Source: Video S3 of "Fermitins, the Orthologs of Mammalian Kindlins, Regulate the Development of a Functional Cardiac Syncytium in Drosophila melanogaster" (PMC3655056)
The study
The authors use RNAi in Drosophila cardiomyocytes to lower expression of Fermitin 1 and Fermitin 2 (Fit1, Fit2), the fly orthologs of the integrin-binding protein Kindlin-2, and examine the structure and beating of the adult heart.

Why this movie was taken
It is one of four movies comparing hearts of different genotypes. This fly is Hand-Gal4; UAS-Fit1 VDRC: the Hand-Gal4 driver, active in cardiomyocytes, pericardial nephrocytes and gut enterocytes, expresses a Fit1 RNAi line that the authors report targets both Fit1 and Fit2 message. By the methods, adult females 5-7 days old were opened from the ventral side in artificial haemolymph to expose the heart lining the dorsal cuticle, and filmed over abdominal segments A2 and A3. Single greyscale panel, no fluorescent marker. 300 frames covering about 10 s (about 0.033 s per frame). No scale bar or printed clock; orientation is not stated.

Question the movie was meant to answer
How does the heart wall move during beating in a fly of this genotype, in rate, in extent and in different regions of the heart?

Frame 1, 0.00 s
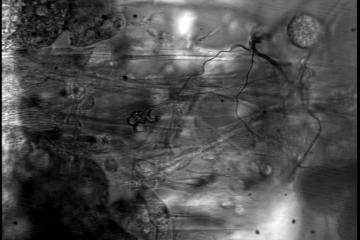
The adult fly heart is a muscular tube along the dorsal midline, one layer of cardiomyocytes thick, normally flanked by pericardial nephrocytes and suspended by alary muscles. In wild-type flies, mostly circumferential myofibrils squeeze the lumen and drive haemolymph, which re-enters through valved ostia as the wall relaxes. The beat is myogenic, so it can continue after dissection in artificial haemolymph.

Each contraction needs myofibrils anchored to the membrane, matrix and neighbouring cells. Kindlins bind integrin β tails and, with talin, promote integrin activation and adhesion. Hand-Gal4 knockdown of Fit1 and Fit2 therefore tests whether weaker anchorage changes the rate, extent or regional uniformity of wall movement.

Here the heart lies along the long axis of the field, within a band of lengthwise fibres that probably includes the ventral longitudinal muscle layer beneath the tube. Oblique strands may be alary fibres. Dark branching tracheae bring air to the tissue, the dense lobes alongside are probably fat body, and the round granular cell could be a nephrocyte. The two heart walls are hard to trace without label, which could reflect overlying tissue and focus as easily as disordered muscle. One frame cannot distinguish systole, diastole or arrest, so contractile state remains open.

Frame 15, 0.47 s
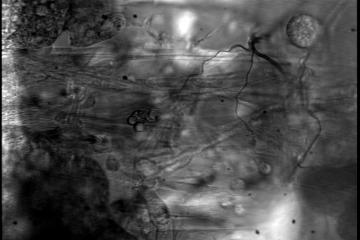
Two muscle events happen in quick succession. Fibres at the fat-body end of the exposed tube, between the two fat-body lobes, are already relaxing at 0.00 s, rest, then contract again at about 0.30 to 0.37 s. They move toward the midline on one side only and draw the trachea slightly along the long axis. The main tube then beats, from about 0.35 s to a peak at 0.40 to 0.43 s. By 0.47 s it is partly released.

In the main beat, tissue on opposite sides of the tube moves toward the midline, as expected if circumferential myofibrils narrow it. The main trachea moves only about a third as far as the most mobile tissue and the granular cell less, so this is not a shift of the whole preparation, though tissue also moves through focus. A myogenic action potential releasing calcium would explain the abrupt start, and the knockdown leaves some force transmission intact. The end twitch could be a neighbouring heart segment or the ventral longitudinal muscle, and whether it triggered the beat cannot be told from one pair. One beat gives no rate.

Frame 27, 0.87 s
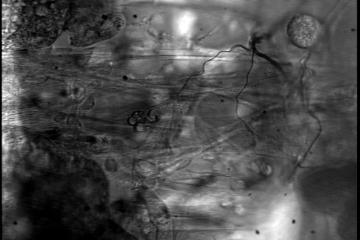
The main tube relaxes and stays at rest, while the fibres at its fat-body end twitch alone. Most of the tube's recoil is done by about 0.50 to 0.54 s: the transverse striations spread, and a large smooth-edged rounded body over the tube, perhaps a pericardial nephrocyte, regains its outline. The beat lasts about 0.1 s at half height and under 0.2 s overall. Then, from about 0.77 to 0.90 s, the fat-body-end fibres again shift toward the midline, roughly 0.5 s after their previous twitch, and the rest of the tube does not follow.

The quick release fits SERCA returning calcium to the sarcoplasmic reticulum, cross-bridges detaching, and stretched matrix and alary muscles reopening the tube. The lone twitch means that contractile tissue at that end can fire without the main tube. It could be a heart segment that is poorly coupled to its neighbours, or ventral longitudinal muscle, which is thought to be modified skeletal rather than cardiac muscle [PMC10744189]. Recoil suggests that some elastic coupling survives the knockdown.

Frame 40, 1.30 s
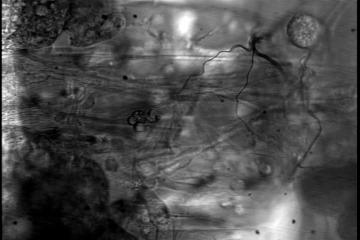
The fat-body-end fibres twitch again, and the main tube then starts its second beat. The lone twitch just seen ends, the end rests briefly, and it contracts from about 1.10 to 1.24 s, only about 0.33 s after the previous one. This time the pull reaches farther: the main trachea and granular cell are drawn slightly along the long axis while the rounded body and striations stay in their resting pattern. At 1.30 s the main tube has only just begun to move, with slight softening of the granular patch beside the rounded body.

The two main-tube onsets are about 0.95 s apart, giving a provisional rate near 1 beat per second. The end fibres fired twice in that span, once alone and once about 0.2 s before the beat. So the two regions do not share one rhythm, although the second twitch may have excited or stretched the tube into firing. Pacemaker currents within the main tube could also have reached threshold on their own. One interval cannot show whether the knockdown slows it.

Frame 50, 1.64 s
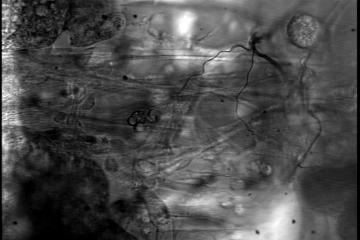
The second contraction runs its course and the main tube returns to diastole. Displacement peaks at 1.37 s, when tissue on both sides of the tube moves toward the midline, the lengthwise fibres bow and the coiled dark structure shifts slightly. Release is under way by 1.44 s and mostly complete by 1.47 s, as the rounded body and the granular patch beside it regain their outlines. The main trachea moves toward the tube with the beat, but only about a quarter as far as the most mobile tissue. From about 1.61 s the fat-body-end fibres begin to twitch again, with the main tube at rest.

The beat again lasts about 0.1 s at half height, so two near-identical pulls at the same site strengthen the case for a repeating heartbeat. Fast recoil probably reflects quick cross-bridge detachment as calcium is cleared, with matrix and alary fibres re-extending the tube. The inward movement from both sides suggests narrowing of the tube rather than a one-sided body-wall twitch, but without traceable wall edges its diameter cannot be measured.

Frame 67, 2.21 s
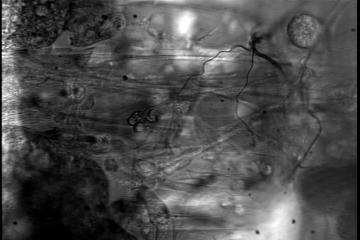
The main tube stays in diastole through 2.21 s, while the fibres at its fat-body end twitch twice. The first twitch peaks near 1.67 s and tugs the main trachea along the long axis until about 1.8 s, and no beat follows it. The second begins near 2.14 s and is at its height at 2.21 s, when the fibres at that end are displaced but the rounded body, striations and coil still hold their resting positions.

The main tube has now rested for about 0.8 s since its last onset, so its next beat is due on the rhythm seen so far, but it has not started. The end fibres have fired about every 0.3 to 0.5 s, roughly twice as often as the main tube. A segment with its own pacemaker and poor electrical coupling to its neighbours could do this, and weakened cardiomyocyte adhesion is one possible reason. Independently driven ventral longitudinal muscle is the main alternative. The movement is confined to one side of that end, so it does not look like a complete circumferential squeeze.

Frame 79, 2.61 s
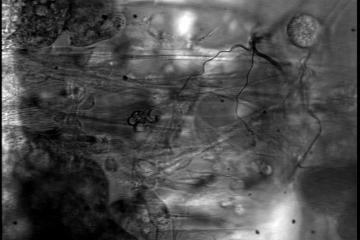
The main tube makes its third beat and relaxes, and the fat-body end then twitches on its own. The beat starts at about 2.24 s, just after the end fibres fired. It peaks near 2.30 s, when the rounded body's edge dissolves and the granular patch beside it smears, and release is nearly complete by 2.41 s. From about 2.51 to 2.64 s the end fibres contract again and the trachea is drawn slightly along the long axis, while the main tube does not respond.

The second and third peaks lie about 0.92 s apart, and the beat keeps its width of about 0.1 s at half height, so each calcium transient probably rises and clears in a similar way. The end fibres have so far alternated, one twitch shortly before a beat and the next without one. That is what partial block between two excitable regions would give, the slower one still refractory or below threshold at every second stimulus. Mechanical tugging or chance timing could imitate it. Transverse striations between coil and rounded body move too, possibly circumferential heart myofibrils, but lumen narrowing remains unproven.

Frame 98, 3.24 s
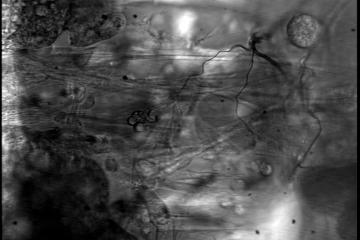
The main tube completes its diastole and beats a fourth time, again just after the fat-body end has fired. The end fibres contract from about 2.98 s. The tube starts at about 3.08 s and peaks near 3.14 s, when the small cell beside the fat body is displaced and the transverse striations between coil and rounded body slant. By 3.24 s most of this has reversed and the rounded body's edge is back.

This beat peaks about 0.85 s after the third, against about 0.97 and 0.92 s before, so the rhythm is near 1.1 per second and slightly quickening. Each cycle is mostly rest in the main tube, suggesting that the slow step is recovery of excitability rather than calcium removal or recoil.

The end fibres keep to the same alternating pattern, with a lead of about 0.1 s. The regions differ in timing as well as in extent: movement is strong around the rounded body and neighbouring fibres, smaller near the main trachea, and independently timed at the fat-body end. Whether the end is heart or overlying muscle decides if this is a regional heart defect.

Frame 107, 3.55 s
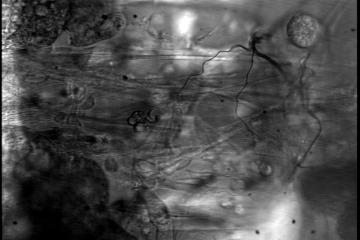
The main tube finishes relaxing from the fourth beat and stays in diastole, while the fat-body end fires alone once more. The last small recoil of the tube is over by about 3.4 s, with the striations between coil and rounded body back in their resting pattern. From about 3.44 s the end fibres contract, peaking near 3.5 s and pulling the trachea slightly along the long axis, but the rounded body and the tissue around it do not move.

This is the fourth twitch that the main tube has not followed, and it comes about 0.45 s after the one that preceded the beat, so the two-to-one alternation persists. If the end is a heart segment, the main tube is probably refractory or too weakly coupled to be excited so soon after its beat. If it is ventral longitudinal muscle, the alternation would need a shared drive or stretch.

The tube's own release again looks passive: with cross-bridges detached, stretched matrix and alary fibres draw the tissue back, so some elastic attachment still works despite the knockdown.

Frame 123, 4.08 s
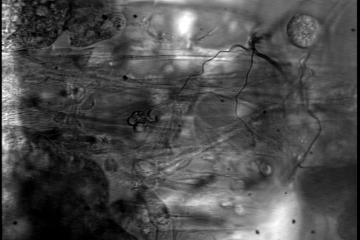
The main tube rests throughout, and by 4.08 s only its fat-body end is contracting. The lone end twitch near 3.5 s fades, everything is quiet, and the end fibres then fire from about 3.98 s. At 4.08 s they are displaced toward the midline and the main trachea is being drawn along the long axis, yet the rounded body keeps its edge and the striations their resting pattern, so a fifth beat has not begun.

One full second has passed since the fourth onset, so this diastole is already longer than the three earlier intervals of about 0.85 to 0.97 s. The end fibres have also slowed slightly, with about 0.54 s since their last twitch.

Across earlier beats the tube has followed this end after roughly 0.1 to 0.2 s. Activity spreading slowly from the fat-body end into the main tube would explain that order, and weak junctions between cardiomyocytes could slow the spread. The end might equally be separate muscle whose pull stretches the tube toward threshold. Wall excursion is still unmeasured.

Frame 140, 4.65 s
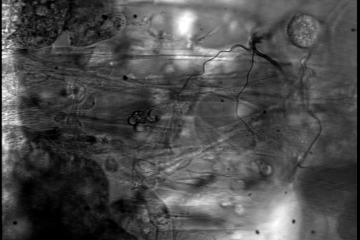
The main tube makes its fifth beat and relaxes back into diastole. It starts at about 4.15 s, as the trachea is still held by the end twitch, and peaks near 4.23 s, when the rounded body's edge dissolves, the granular patch beside it smears and the striations between coil and rounded body slant. Release is incomplete at 4.28 s and nearly complete by 4.35 s, with only slight settling to 4.65 s.

The fifth peak comes about 1.08 s after the fourth, longer than the earlier 0.85 to 0.97 s, so the rhythm is less steady than it first looked. The fat-body-end fibres led this beat by about 0.2 s, against about 0.1 s before the two previous beats. A variable delay fits weak electrical or mechanical coupling between two regions better than an even conduction wave along one well-joined tube, though chance overlap of two rhythms remains possible.

The near-identical resting arrangement after five beats suggests that the remaining attachments do not slip measurably from beat to beat, despite the knockdown. Lumen narrowing still cannot be judged.

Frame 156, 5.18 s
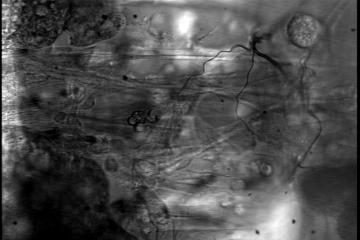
The main tube remains in diastole, and the fat-body end twitches once without it. The end fibres contract from about 4.68 to 4.82 s, and the trachea is drawn slightly along the long axis until about 4.9 s. The rounded body keeps its edge and the striations keep their resting pattern at every moment through 5.18 s, and no end twitch occurs after this one.

The last beat began at about 4.15 s, so the tube has now rested about 1.0 s, close to the previous interval of about 1.07 s. The pause is long for this heart but not yet exceptional. Onsets so far have come 0.84 to 1.07 s apart, so pacemaker timing varies.

The end twitch is a separate event rather than a failed beat, since the main tube did not move. It came about 0.5 s after the fifth beat, when the tube had rested about as long as before other unanswered twitches. If the two regions are coupled, one extra stimulus at that stage does not excite the tube. A dissected heart can also vary its rate, so the knockdown need not be the cause.

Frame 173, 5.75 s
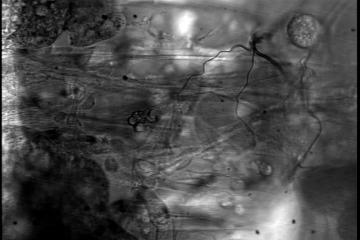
The main tube makes its sixth beat without a lead from the fat-body end, and the end twitches afterwards. The beat begins at about 5.25 s and peaks near 5.32 s, when the striations between coil and rounded body are redrawn, the granular patch is smeared and the rounded body's edge is broken up. Release is well advanced by 5.38 s and nearly complete by 5.42 s. The end fibres then contract from about 5.38 to 5.52 s, and the tissue settles to 5.75 s.

The end had last fired more than half a second earlier, so the main tube has its own pacemaking ability and did not need that end to start this beat. The reversed order also argues against a fixed direction of spread. Excitation could have travelled back toward the fat-body end, or the two regions may simply have fired independently.

The fifth and sixth peaks lie about 1.09 s apart, almost the same as the previous interval, so this beat is not uniquely late. The fast pull and release are unchanged, suggesting variable timing with preserved contractile machinery.

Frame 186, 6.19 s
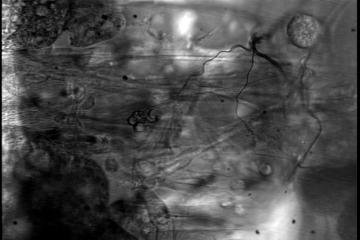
The main tube rests until about 6.19 s, and its fat-body end fires first. All tissue holds still to about 6.05 s. The end fibres then contract, peaking near 6.12 s, about 0.67 s after their last twitch. By 6.19 s they are relaxing, and the main tube is only beginning its seventh contraction, with slight movement of the rounded body's edge and the striations beside it.

This onset follows the sixth by about 0.94 s, between the short and long intervals seen before, so the rhythm varies by about a tenth of a second or more around a similar mean. The usual order, fat-body end first and tube about 0.15 s later, returns after the reversed order of the sixth beat.

The end fibres no longer fire twice per beat: one twitch accompanied the last beat and one leads this one. If the end is a heart segment, its pacemaker has slowed enough for each impulse to find the main tube recovered. Recovery of excitability in the tube, rather than force, would then set how many twitches it follows.

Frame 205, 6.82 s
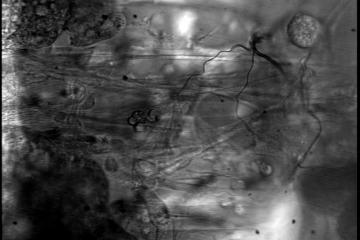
The seventh contraction peaks and the main tube returns to diastole, which confirms the onset at 6.19 s. Displacement is greatest at about 6.25 s, when the lengthwise fibres bow, the granular patch smears and the rounded body's edge fades. Release is well advanced by 6.32 s and nearly complete by 6.39 s, with only slight settling to 6.82 s. The main trachea and granular cell move only a fraction as far as the tissue over the tube.

After this beat the whole exposed heart is quiet for more than 0.4 s. The fat-body end, which earlier twitched midway through most rests, does not fire in this one, so its rhythm has slowed toward that of the main tube.

The sixth and seventh beats look alike in brevity and recoil although only the seventh was led by the end fibres. That suggests that the main tube's contraction is complete however it is triggered, as expected if its own cardiomyocytes still fire together. Force and true wall excursion remain unmeasured.

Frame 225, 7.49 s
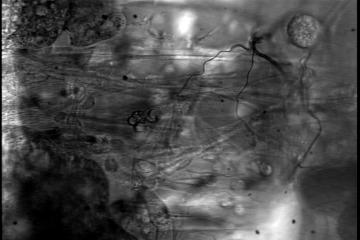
The heart makes an eighth, early beat and returns to diastole. The fat-body-end fibres contract first, from about 6.86 s, and the main tube follows within 0.1 s. It starts near 6.92 s and peaks at about 6.96 s, when the rounded body's near edge dissolves and the patch beside it blurs. By 7.09 s these features are largely restored. Nothing more contracts by 7.49 s, at the end fibres or in the main tube.

This peak follows the seventh by only about 0.71 s, the shortest interval so far. The eight beats average about 0.94 s apart, with intervals from about 0.7 to 1.1 s, so pacemaker timing fluctuates around a similar mean. A control heart would be needed to link this to Fit1/Fit2 loss.

The end fired about 0.77 s after its previous twitch and the tube followed promptly, so the end may have triggered this beat early. If so, the main tube can be excited about 0.7 s after its last beat, whereas twitches coming about 0.5 s or less after a beat were not followed.

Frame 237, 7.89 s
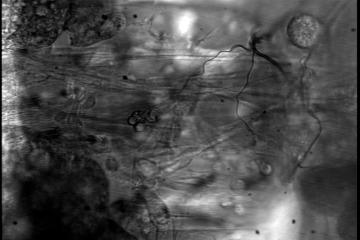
The heart makes its ninth beat, led by the fat-body end, and is relaxing by 7.89 s. The end fibres contract from about 7.59 to 7.73 s and draw the main trachea and granular cell slightly along the long axis, while the rounded body and striations stay at rest. The main tube starts at about 7.76 s and peaks near 7.82 s, when the lengthwise fibres bow, the striations are redrawn and the body's edge fades. Most of this has reversed by 7.89 s.

The peak falls about 0.85 s after the eighth, and the nine beats average about 0.93 s apart. Calcium release and clearance probably remain fast, since timing varied more than the twitch itself.

The end leads the tube by about 0.17 s here, against about 0.08 s in the eighth beat. The two regions now fire one for one, but with a delay that varies about twofold, so they behave as linked loosely rather than as one continuous contracting sheet. Slow or uncertain conduction across weak junctions would do this, as would stretch of the tube by a separate muscle.

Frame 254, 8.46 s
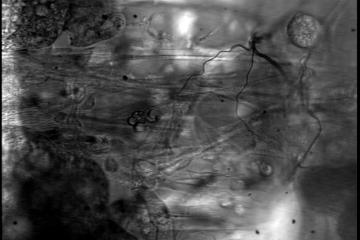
The main tube finishes its ninth beat and rests, and by 8.46 s its fat-body end is contracting again. The rounded body regains its edge and the striations return to their resting pattern by about 7.95 s, and both then hold still. From about 8.43 s the fibres at the fat-body end move toward the midline. At 8.46 s the rounded body, striations and coil have not moved, so the tenth beat of the main tube has not begun.

The end's own interval is now about 0.83 s, compared with 0.3 to 0.5 s early in the recording. It has slowed progressively, probably because its pacemaker currents reach threshold more slowly, as the preparation ages or as the neighbouring tube resets it after each beat.

The tube has rested about 0.7 s since its last onset, roughly the shortest interval seen so far. If the two regions are coupled, a beat should be possible now. If they are separate muscles, the tube could stay quiet. The frames up to here cannot decide.

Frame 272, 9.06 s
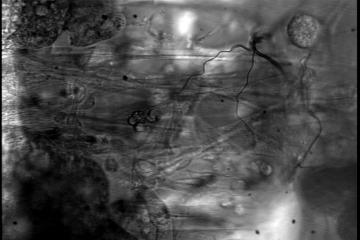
The main tube makes its tenth beat about 0.1 s after its fat-body end fires, then returns to diastole. The end fibres peak near 8.48 s with the main tube still. The tube starts at about 8.56 s and peaks near 8.62 s, when the rounded body's edge dissolves, the granular patch smears and the striations beside it fan out. Release is incomplete at 8.66 s and nearly complete by 8.73 s, and the tissue holds still to 9.06 s.

The peak comes about 0.80 s after the ninth, and ten beats average about 0.91 s apart. The beat lasts about 0.1 s at half height, like the others, so a shorter diastole has not visibly slowed calcium handling or release.

This is the fourth beat in a row led by the end, by about 0.08 to 0.17 s. Such a consistent order suggests real coupling, electrical or mechanical, and makes pure coincidence less likely. Whether Fit1/Fit2 loss weakens that coupling cannot be judged without a control, and wall excursion remains unmeasured.

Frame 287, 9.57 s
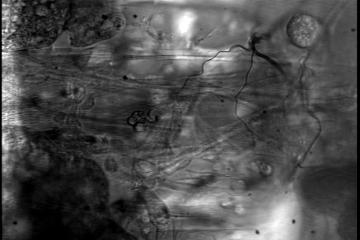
The main tube makes an eleventh beat on its own, and the fat-body end follows. The tube starts at about 9.33 s with no preceding end twitch and peaks at 9.36 to 9.40 s, when the granular patch is redrawn, the striations beside it slant and the rounded body's edge shifts. It is nearly released by 9.50 s. The end fibres then contract from about 9.46 s, and at 9.57 s they are still drawing the fine and main tracheal branches along the long axis.

This peak follows the tenth by about 0.77 s. Eleven beats average 0.90 s apart, about 67 per minute, with intervals from about 0.7 to 1.1 s.

As in the sixth beat, the tube fired when the end had been silent for a long time, here about 0.9 s, and the end came second. Each region can therefore start by itself, and either can come first. That fits two pacemaking regions with partial coupling, or heart and separate muscle affecting each other by stretch.

Repeated recoil suggests that the remaining attachments hold under load. Lumen narrowing cannot be measured without traceable walls.

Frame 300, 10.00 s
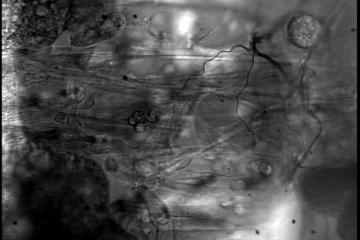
The heart spends this last interval at rest once the fat-body end has relaxed. The end fibres release by about 9.6 s, and the trachea they had pulled along the long axis slides back by about 9.75 s, somewhat more slowly, as stretched matrix re-extends. From then to 10.00 s the rounded body, striations, coil and end fibres all hold still, and no twelfth beat has begun about 0.67 s after the eleventh onset.

Over 10 s, the main tube of this Fit1/Fit2 knockdown heart makes eleven clear beats, brief and separated by long rests. The fat-body end contracts sixteen times, besides the twitch already ending at the start. Nine beats followed an end twitch by about 0.1 to 0.2 s, two came first, and five end twitches stood alone. The heart therefore keeps excitability, contraction and recoil, but the exposed tissue does not work to one beat. If the end is part of the heart, its cardiomyocytes are not fully synchronised with the rest. If it is ventral longitudinal or other muscle, the heart itself may be uniform. A control heart would show which pattern is normal.

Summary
The adult fly heart is a myogenic muscular tube: calcium drives its myofibrils to shorten, and stretched matrix and alary fibres help reopen it. In this Fit1/Fit2 knockdown fly the main tube contracts eleven times, with peaks near 0.41, 1.38, 2.30, 3.15, 4.23, 5.31, 6.26, 6.97, 7.82, 8.62 and 9.39 s. In each beat, tissue on both sides moves toward the midline. The beat lasts about 0.1 s at half height and is over within 0.2 s, so diastole fills most of each cycle.

A second rhythm runs at the fat-body end. Fibres on one side there twitch sixteen times, near 0.33, 0.84, 1.17, 1.67, 2.21, 2.58, 3.03, 3.48, 4.03, 4.75, 5.45, 6.12, 6.89, 7.65, 8.48 and 9.53 s, after one ending at 0.00 s. The twitches at 0.84, 1.67, 2.58, 3.48 and 4.75 s leave the main tube still. Nine twitches come 0.08 to 0.21 s before a beat, more often than shuffled timing gives. The beats at 5.31 and 9.39 s come first.

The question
The movie answers partly. Rate: the mean interval is 0.90 s (67 beats per minute), from 0.71 to 1.09 s. In the study's matching 10 s movies, a w1118 heart beats 28 times (0.35 s apart) and a driverless Fit1 RNAi heart 19 times (0.52 s), both far more regularly. This heart is slower and less regular, but each movie is one fly.

Extent: excursions vary by only about 6% from beat to beat. Without traceable wall edges or a scale bar, diameter and fractional shortening are unavailable.

Regions: the main tube and the fat-body end do not share one rhythm. Both control hearts move at one rate almost throughout the field. In a second movie of this genotype, separate areas contract at different times. Regional loss of synchrony is therefore plausible, but the end fibres here could be ventral longitudinal muscle, thought to be modified skeletal muscle [PMC10744189].

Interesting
1. Early on, the end fibres fire about twice per beat, and later about once, as their interval lengthens from 0.3 to 0.5 s to 0.7 to 1.0 s. This resembles partial block between two weakly coupled pacemaking regions. In other work, depleting Talin, another integrin adhesion protein, from the fly heart gave asynchronous contraction of cardiomyocytes [PMC4482443]. The timing is certain, the tissue's identity is not. Calcium imaging restricted to cardiomyocytes, with junction staining, would test it.

2. Excursion and twitch duration look similar after rests of 0.7 and 1.1 s. Calcium release and clearance may recover fully within about 0.7 s. Confidence is moderate, since tissue motion is not force. Calcium imaging while pacing at different intervals would test it.

3. Each region can start alone. The two beats without a lead twitch show that the main tube has its own pacemaker, or one outside the field. Variable delays in the other nine suggest coupling by weak junctions or by stretch. Cutting or cooling the fat-body end during recording would separate these.

